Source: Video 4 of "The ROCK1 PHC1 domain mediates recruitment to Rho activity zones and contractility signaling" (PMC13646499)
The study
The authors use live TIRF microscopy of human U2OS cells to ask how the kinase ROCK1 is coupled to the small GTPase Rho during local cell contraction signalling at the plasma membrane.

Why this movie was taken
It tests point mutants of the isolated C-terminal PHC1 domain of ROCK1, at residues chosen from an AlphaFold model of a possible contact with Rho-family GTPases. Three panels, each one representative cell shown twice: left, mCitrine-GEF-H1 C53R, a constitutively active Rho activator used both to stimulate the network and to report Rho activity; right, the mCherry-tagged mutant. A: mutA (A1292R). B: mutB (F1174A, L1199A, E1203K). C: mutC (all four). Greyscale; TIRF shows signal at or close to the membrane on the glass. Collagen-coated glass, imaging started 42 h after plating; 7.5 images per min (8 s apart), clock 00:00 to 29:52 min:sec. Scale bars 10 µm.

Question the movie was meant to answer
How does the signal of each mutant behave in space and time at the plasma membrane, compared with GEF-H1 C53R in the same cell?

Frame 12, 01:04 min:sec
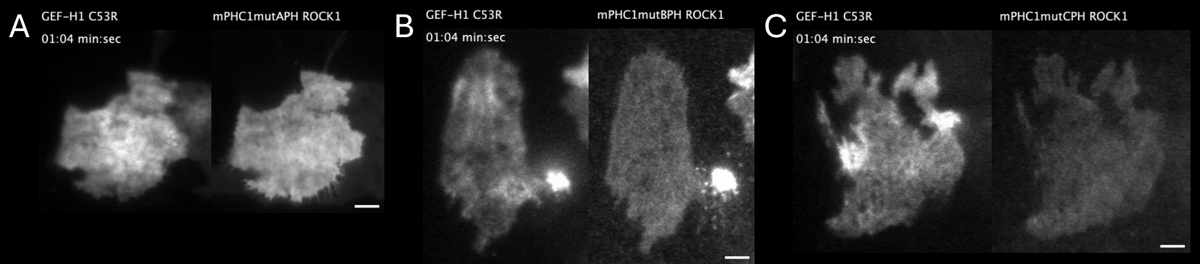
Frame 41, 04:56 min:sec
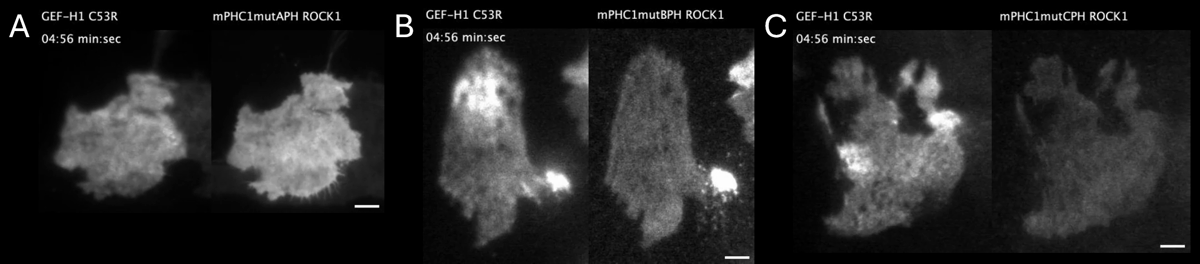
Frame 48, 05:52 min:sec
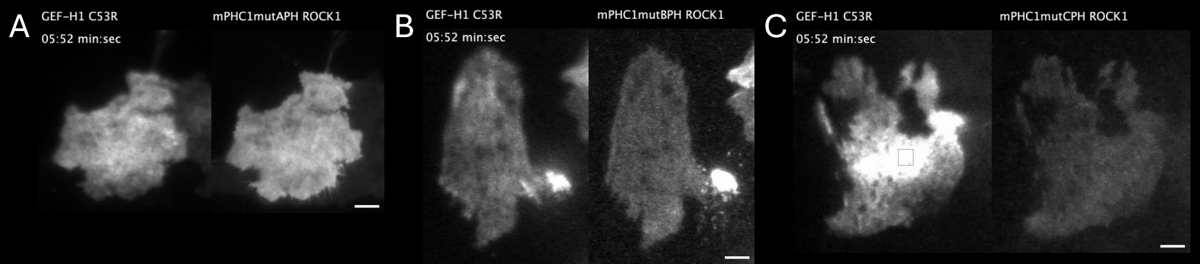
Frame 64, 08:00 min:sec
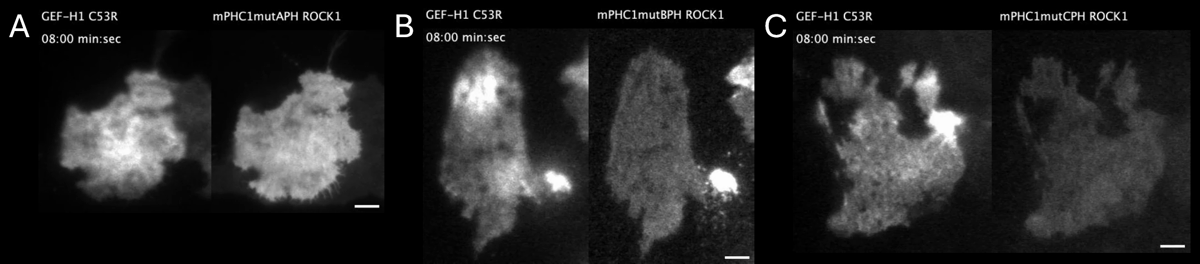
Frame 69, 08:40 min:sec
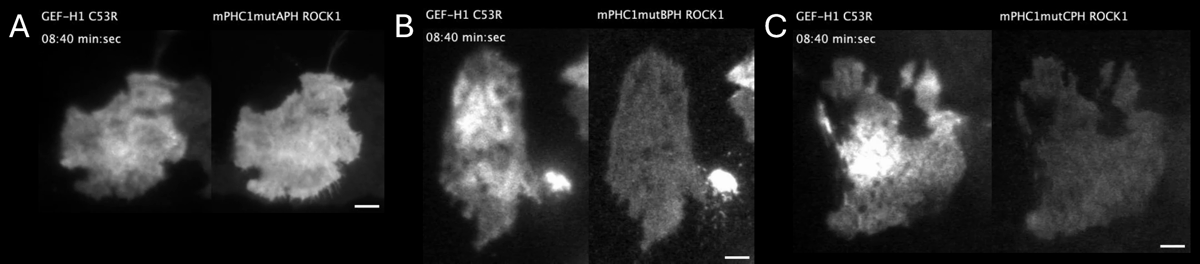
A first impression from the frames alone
MutA shows a small rise that lags each Rho pulse by about a minute and a half. According to the notes and summary measurements, mutA does not rise with GEF-H1 but reaches a few percent above rest about 1.5 min after each peak (for example near 03:00, 13:36 and 19:52). The contact sheets alone are too coarse to show this. The delay argues against direct co-recruitment. It could report contraction bringing more cytoplasm near the glass, or a slower membrane change such as a lipid that the PH-C1 fold still recognises after the predicted Rho contact is broken. If so, the mutant would reveal a second, delayed membrane input to ROCK1 that wild-type recruitment hides. Lipid binding by ROCK PH-C1 regions is known from other work; its role here is a guess.

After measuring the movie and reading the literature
Faint late mutA brightening in one pulsing cell
In the one cell available, a ROCK1 fragment mutated at its predicted Rho contact brightens a few percent with every Rho pulse and goes on rising for about a minute after the peak in four of five pulses, while that cell contracts; whether contraction causes it could not be tested.

The deciding tests cannot be run: there is one mutA cell, with no volume, membrane or myosin marker in it. The cause is therefore open.

Seen: this cell pulses almost as a whole, with five GEF-H1 C53R peaks (the Rho readout) about 5.6 min apart. The A1292R mutant of the ROCK1 PHC1 domain brightens in the cell centre by 2.4-3.9%. The first reader said that it does not rise with GEF-H1. It does, in 5 of 5 pulses, and by 1.7-3.9% by the time of the peak. In 4 of 5 pulses it then gains another 1.3-2.3% over the next 64 s, while GEF-H1 declines; in the fifth it does not. The overall correlation is best at about one minute (r 0.85) and both halves of the movie agree, but with so few cycles the odds against chance are modest (p = 0.03).

The likeliest reading is mechanical. In 5 of 5 pulses the cell's spread area falls after the peak. Material flows inward fastest 48-64 s after it, and the mutA maximum moves from edge (-16 s) to centre (+64 s) while fine texture fades. Contraction that thickens the cell or changes its depth over the glass would do this to a mostly cytoplasmic probe. The source paper cites myosin peaking about 40 s after Rho, with inward flow, and PMC10724141, the nearest paper opened, warns that volume changes can alter TIRF signals.

Several measurements go against that reading. The mutC cell shows inflow at the same delay (+56 s, r 0.68) and pulses of similar width, yet no late rise, so inflow alone is not enough. Only cell A, of six compared, has spread area tightly locked to the pulse, which may be the difference but is a comparison of single cells. Inside cell A the lagged rise is larger where GEF-H1 is stronger, not where inflow is stronger. The volume marker of Video 1B shows no late rise. I therefore hold the mechanical reading at about 50%.

A second, delayed membrane input is about 8-10%. MutB and mutC lack the late rise (0 of 2), and none of the other reporters shows a separate late maximum, though mC1 and mutRBD lean late. The source states that the domain lacks lipid-recognition signatures.

The passages of the source text read do not mention the effect. Fig 3E-F, which plot mutA, could not be opened. What is left as new is one faint late signal in one cell, of low interest until a co-expressed volume marker is imaged.

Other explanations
1. Chance locking of slow drift with five near-periodic pulses, about 20%. For: p 0.03, one cell, fifth pulse disagrees. Against: both movie halves agree.
2. Delayed membrane state (lipid, charge or late Rho-family partner) read by the mutant fold, about 10%. For: lag; amplitude tracks local GEF-H1; volume marker and mutC lack the rise. Against: mutB and mutC, on the same fold, lack it (not decisive, they carry further mutations, and mutC includes A1292R); lag varies from edge to centre; the source states that the domain lacks phosphoinositide or diacylglycerol signatures. A lipid-dead mutA is needed and absent.
3. Focus or TIRF-depth change not caused by cell shape, about 10%. For: texture falls as brightness rises. Against: neighbour and background flat at that lag.
4. Residual recruitment with slow release, or bleed-through, alone, about 10%. For: 5 of 5 pulses rise with GEF-H1. Against: bleed-through cannot peak late; edge-to-centre shift.

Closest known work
Nearest, PMC10724141 (opened by passages): states that cell-volume change can alter the TIRF signal and corrects it with a cytosolic marker. Same: TIRF, Rho-linked shape change, non-recruited probe. Differs: induced perturbation, mainly Neuro-2a and A431 cells, no late rise of a ROCK1 mutant. Left as new: only the roughly one-minute late gain of mutA in one cell, cause unknown.
PMC7710677 (opened by passages): delayed myosin and contractile flow after Rho in the same kind of U2OS network; no inert-probe lag in the passages read.
PMC11378911 (opened by passages): Rho, then delayed myosin, in retractions; geometry confounds cytosolic probes; endothelial cells.
PMC13737125 (opened by passages): charge-based membrane binding of PH-C1; no timing in the passages read.
PMC13646499: source. Graessl 2017 and Wen 2008 not opened; known only through other papers' citations.

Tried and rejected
Rejected: 'mutA does not rise with GEF-H1' (it does in 5 of 5 pulses); drift, background and neighbour as causes; convergence as a sufficient cause (mutC).
Uninformative: contact sheet by eye; impulse-response fit, too smooth; a first six-cell flow run that returned nothing, repeated successfully at half resolution.
Method finds known cases: Rho sensor r 0.92 and mPHC1 r 0.92 at 0 s, ROCK1 0.68 at +8 s. Nulls by circular shift and phase randomisation. Literature searches: no such report found.
Could not be run: second mutA cell, volume marker or myosin marker with mutA, lipid-dead mutA, myosin inhibition.

